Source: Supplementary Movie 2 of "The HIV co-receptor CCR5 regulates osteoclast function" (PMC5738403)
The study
The authors culture osteoclasts, the large multinucleated cells that resorb bone, from human precursors and from the bone marrow of wild-type and Ccr5-deficient mice, and ask whether the receptor CCR5 has a role in these cells.

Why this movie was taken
It is the Ccr5-/- half of a pair; Supplementary Movie 1 shows wild-type cells. Mouse bone marrow cells were grown into osteoclasts with M-CSF and RANKL, infected with an adenovirus carrying GFP, and filmed live on a culture dish at 37 °C from 24 h after infection, by fluorescence microscopy with a ×20 lens. Green is GFP, used as a general cell label and not as a marker of a particular structure. There is a single panel. Methods give one image every 10 min for 10 h; the file has 34 frames with no printed clock, so the span shown is unsure. The white scale bar is unlabelled; the matching figure panel uses 100 µm.

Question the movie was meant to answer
How do the outline and position of a Ccr5-deficient osteoclast behave over time, and does this differ from wild type?

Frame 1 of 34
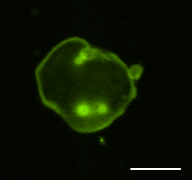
This is a mature osteoclast, built when bone marrow macrophage precursors under M-CSF and RANKL fused into one giant cell with many nuclei. On bone, such a cell alternates between crawling and sealing itself down to secrete acid and proteases. On a culture dish, osteoclasts are known to gather podosomes, actin cores ringed by integrin adhesions, into a belt at the edge, and Rho-family GTPases and Src/Pyk2 signalling govern its assembly and turnover. CCR5, a chemokine receptor, could feed into that machinery, so the test is whether a cell lacking it still spreads, retracts and moves normally.

The cell is now well spread, roughly 200 µm across if the bar is 100 µm. Because GFP fills the cytoplasm, brightness mostly reports thickness: the interior is flattened to a thin sheet, while a thicker rim runs around nearly the whole margin, where a podosome belt would lie, though actin is not labelled. The brightest masses, two low in the cell and one near an inward notch in the upper edge, are probably thick cytoplasm around clustered nuclei. The outline is rounded, with no single dominant leading front. A small GFP-positive body touching the flank may be a neighbouring cell or a protrusion; one frame cannot decide.

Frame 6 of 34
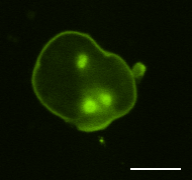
The osteoclast repairs a weak stretch of its margin and keeps spreading. The upper edge first draws taut into a thick, straight cord running from the bright mass at the notch. That thickening then shifts along the margin toward the flank and thins, and the edge bulges outward again. This looks like local contraction followed by renewed protrusion, probably a break in the podosome belt, actomyosin pull on the loosened edge, then Rac-driven spreading and belt reassembly; GFP alone cannot show those steps.

The cell now has a thin, smooth rim around most of its outline and covers about 13% more area, with almost no edge given up. The lobe beyond the notch has advanced by up to 15–20 µm if the bar is 100 µm. Only the lower margin stays thick and narrows into a lip, so spreading is uneven. The upper mass now lies free inside the cell and the lower pair has moved inward by almost 20 µm, supporting nuclear clusters carried by the cytoskeleton.

The small flank body separates briefly, then touches again, so it is probably a neighbouring cell. Loss of CCR5 has not abolished edge remodelling.

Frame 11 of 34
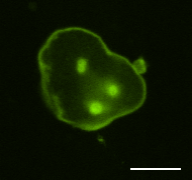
The osteoclast is becoming polarised: one flank lets go and draws in while the opposite flank advances. On the retracting side, the thin rim first thickens at one small spot, and this zone then spreads both ways along the margin as the edge flattens and becomes a broad, ragged band. This probably reflects podosome-belt disassembly spreading sideways from a local break, with actomyosin piling slack cytoplasm behind the freed edge, though GFP shows only the thickening.

The retracting edge has moved in by roughly 15–25 µm and the opposite edge out by about 20 µm if the bar is 100 µm. Debris on the dish barely shifts, so this is not drift. The advancing rim stays thin and smooth, as expected if its belt is intact. The lower presumed nuclear clusters shift toward that side and separate, while the upper one moves only slightly.

The small flank body extends a thin process of its own, strengthening the case for a separate cell; no fusion is visible. CCR5 loss therefore still permits coordinated retraction and advance; whether their extent is normal needs the wild-type movie.

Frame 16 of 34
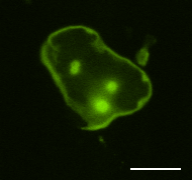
The osteoclast carries its retraction through, pulling in most of the released flank and narrowing into an elongated cell. The loosened margin first caves in, then straightens, as the broad ragged band condenses into a denser cord, probably actomyosin tension gathering the freed edge. Near the lower end the flank has come in by about 35–40 µm if the bar is 100 µm, but the lower lip stays put and is left as a pointed tail, suggesting that adhesion persists there. The upper corner of this flank first pushes out slightly, then thickens and withdraws, so release has spread along the margin.

The opposite edge gains only about 10 µm, so withdrawal outpaces advance. Late on, inward thickenings appear at the old notch and along that advancing rim, perhaps new weak spots in the belt. The lower presumed nuclear cluster gains a thicker cytoplasmic halo as the tail narrows.

The small body elongates and detaches, confirming it is a separate cell. Without CCR5, retraction still works, but here it is poorly matched by spreading.

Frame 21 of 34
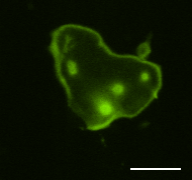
The osteoclast appears to gain a nucleus by fusing with another cell. A bright spindle-shaped body with a long process appears abruptly, within one frame, against the advancing flank. Its mass then lies inside the rim as a compact new spot while the process shortens to a spur. GFP at this flank roughly doubles at that moment, yet total GFP in the field stays within its usual scatter and no comparably bright cell is seen approaching. That fits an unlabelled precursor filling with the osteoclast's own GFP through a fusion pore better than the arrival of a GFP-positive cell, though the pore itself is not visible. The new spot supports reading the other bright masses as nuclear areas. The older small neighbour touches the rim but remains distinct.

During and after the merger, this flank moves out about 25–30 µm if the bar is 100 µm. About 20 µm of that is reached as the body is taken in, so the added cell probably supplies part of the gain. The opposite upper corner briefly regains a smooth rim, then thickens and withdraws by about 20 µm, while the tail stays anchored. The earlier inward thickenings smooth out, and others come and go, suggesting repeated local edge repair. Fusion and edge turnover therefore seem possible without CCR5, though their normality remains untested here.

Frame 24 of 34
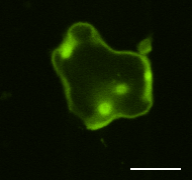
The osteoclast loses its polarity: the flank that had been advancing now lets go, while the upper corner opposite collapses. That flank thickens around the old fusion spur, then its bulge withdraws by about 15–20 µm (if the bar is 100 µm) into a straight band. The newly gained spot moves outward by less than 10 µm, so it is mainly the rim that has come back to meet it. Its persistence fits a lasting merger, but the added material did not sustain the advance.

At the corner, an internal strand first lengthens and meets the rim, fencing off a pocket, and the outer edge then collapses onto it, by roughly 25 µm. Probably a new adhesion or contractile arc formed inside before the old belt was released. The upper presumed nuclear cluster moves about 40 µm into this thickening, as if pulled by the contracting cytoskeleton.

Thin-rimmed lobes beside both retractions push out 5–10 µm, and the tail holds. Without CCR5, this cell remodels its edge vigorously, but over this interval the losses and gains nearly cancel and its centre hardly moves.

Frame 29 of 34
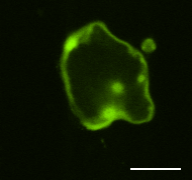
The osteoclast shifts its active edge again. It withdraws its upper corner, fills in the concave margin between that corner and the small neighbour, and extends a thin-rimmed lobe between its fusion flank and tail by about 15 µm if the bar is 100 µm. At the corner, the lobe beside the old retraction first enlarges with a thin rim, then thickens, forms a brief internal strand and collapses inward by about 15–20 µm; the blunt point below it is drawn in by a similar distance. The upper presumed nuclear cluster frees itself from the rim, then is caught up again in the thickened band. Meanwhile, the concave margin advances steadily by about 25 µm behind a mostly thin rim, consistent with spreading on a reassembled belt.

The neighbour stays attached at a pointed corner, then separates and rounds up as that corner smooths, suggesting a weak adhesive contact under tension rather than fusion.

The fusion flank thins from a thick band to a narrower rim, and the gained spot now sits clear inside it, strengthening the case for a lasting merger. The lower nuclear cluster moves into a new thickening near the persistent tail. Without CCR5, belt-like repair continues, but its direction does not persist.

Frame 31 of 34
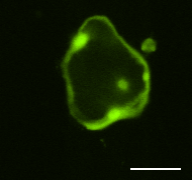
The osteoclast switches sides again, giving up the lobe between its fusion flank and tail while a new lobe grows at its upper apex. The lower lobe's thin rim first thickens on its outer side, then its corner collapses inward by about 20–25 µm if the bar is 100 µm. The lower presumed nuclear cluster ends up compact against the thickened band. Strands within this band probably mark folded cytoplasm or contractile arcs left after belt disassembly; GFP cannot distinguish them.

At the apex, a small thin-rimmed lobe emerges between two thickened stretches. These thin again as it advances by 10–15 µm and broadens, consistent with belt repair spreading from a new protrusion. The upper nuclear cluster shifts inward by almost 20 µm, a little further than its adjacent margin.

The gained spot touches the rim again, so its earlier clearance was temporary, though it persists. The tail still holds and the neighbour stays separate. Without CCR5, protrusion restarts readily here, but retraction elsewhere offsets it.

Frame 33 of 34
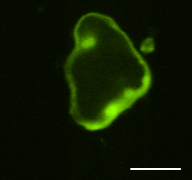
The osteoclast completes the collapse of its lower lobe while its apex keeps spreading. The released corner gives way quickly, then settles into a thick, oblique band, withdrawing by a further 20–25 µm if the bar is 100 µm, about 45 µm since the lobe began to give way. This fits adhesion loss followed by actomyosin condensation, though GFP shows only the gathered cytoplasm. The compact inner spot, probably a nuclear area, first connects to this band through a short bridge and is then absorbed as a bump. It moves about 25 µm to meet the incoming edge, so contraction seems to reach into the cell interior.

The thin-rimmed apical lobe broadens by about 10 µm, and the adjoining margin beside the separate neighbour fills outward. The upper nuclear cluster moves inward, clears most of the rim and dims, as if the thick cytoplasm around it were spreading into the lobe. Just below, the margin is left notched. The gained spot now blends into a thickened rim, and the tail holds. Without CCR5, protrusion and retraction run together, but the anchored cell mainly changes shape.

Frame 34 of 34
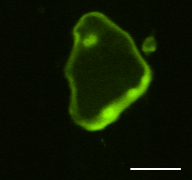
The osteoclast consolidates its last retraction while it goes on spreading slowly at the upper margin. The released edge has almost stopped withdrawing, and its thick band straightens and evens out. The two presumed nuclear areas within it move roughly 10 µm further apart (if the bar is 100 µm), one toward the tail. This suggests tension along the band, probably from actomyosin, is drawing the gathered cytoplasm taut; GFP cannot show the filaments.

Beside the separate neighbour, the margin bulges out by about 5 µm behind a thin rim, as expected of a repaired belt. The upper nuclear cluster now lies compact and free of the rim. The apical lobe's other side flattens and thickens at a small kink, perhaps a new weak spot.

The tail still holds. Over the movie, this CCR5-deficient cell kept protruding, retracting and repairing its edge without a lasting front, and its centre ended about 45 µm from where it began, roughly a quarter of its width. Whether that reflects CCR5 loss requires wild-type comparison across many cells.

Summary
An osteoclast moves by remodelling its adhesive margin. On glass or plastic, other osteoclasts line that margin with a podosome belt, and depleting myosin IIA makes them spread more and move less (PMC6317158), so contraction normally opposes spreading. Here GFP shows only cytoplasm, with thin rims on advancing edges and thick bands on retracting ones.

The movie spans about 5.5 h at one image per 10 min, or 10 h if it covers the full recording. The cell spread by about 20% in area up to frame 10. It repaired its upper edge (frames 1–6), then polarised, one flank withdrawing while the opposite advanced (11–16). It probably fused with another cell (19–21). The advancing flank and upper corner then retracted (24), the margin beside the neighbour filled out (29), and the lower lobe collapsed into a thick band as a new apical lobe grew (31–34). The final area was about 9% above the start, and the centre had moved about 45 µm if the bar is 100 µm, roughly a quarter of the cell's width.

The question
Partly answered. The Ccr5-deficient cell's outline stayed dynamic, turning from rounded (frame 1) to its most elongated shape (18–19), angular (24) and moderately elongated again (34). Its edge shifted by about 2.3 µm per frame on average. The active sites kept changing: the flank that advanced through frame 21 was retracting by 24. The lower tail stayed put. The cell therefore still spreads, retracts and repairs its edge without CCR5.

The wild-type cell in Supplementary Movie 1 was smaller and kept a thick, vacuolated body to one side of a spread lobe. Its edge shifted by only about 1.2 µm per frame and its centre by about 23 µm over the same number of frames. Loss of movement is thus not what this pair shows. However, it is one cell per genotype, the wild-type cell was tethered to a neighbour, and equal frame intervals are assumed. A clearer difference appears in the many-cell tracks toward M-CSF (Supplementary Movies 5 and 6). Measured from the playback, path lengths were similar, but Ccr5-deficient tracks were less direct (median net distance about 81 against 108 µm; 85 and 48 tracks). These are one field each, so directional persistence is the better candidate defect, not proven by the present cell.

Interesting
The lower tail held its place while most of the margin moved (frames 1–34). It could be a stable adhesion that limits travel. I am confident of its persistence, unsure of the cause. Live actin and vinculin or paxillin imaging, with laser release of the tail, would test it.

Presumed nuclear clusters stayed in separate masses and repeatedly joined retracting bands (24, 31, 33–34). In other work, Ccr5-deficient osteoclasts form smaller nuclear clusters, and nuclei scatter to the periphery (PMC10681980), which fits. Actomyosin contraction may pull nuclei, or the incoming edge may simply meet them. I am fairly sure of the association, less of its mechanism. Label nuclei and myosin, then apply blebbistatin or disrupt microtubules.

A bright spot appeared inside the advancing flank after a spindle-shaped body touched it (19–20), and stayed traceable until it blended into the rim (33). Local GFP doubled without a clear rise in total GFP, as if the osteoclast's own label had filled an unlabelled partner. This suggests fusion without CCR5, followed by only a brief advance. I am fairly confident; engulfment remains possible. Mixing precursors carrying different nuclear and cytoplasmic labels would show content mixing, and many events would show whether fusion alters edge movement.

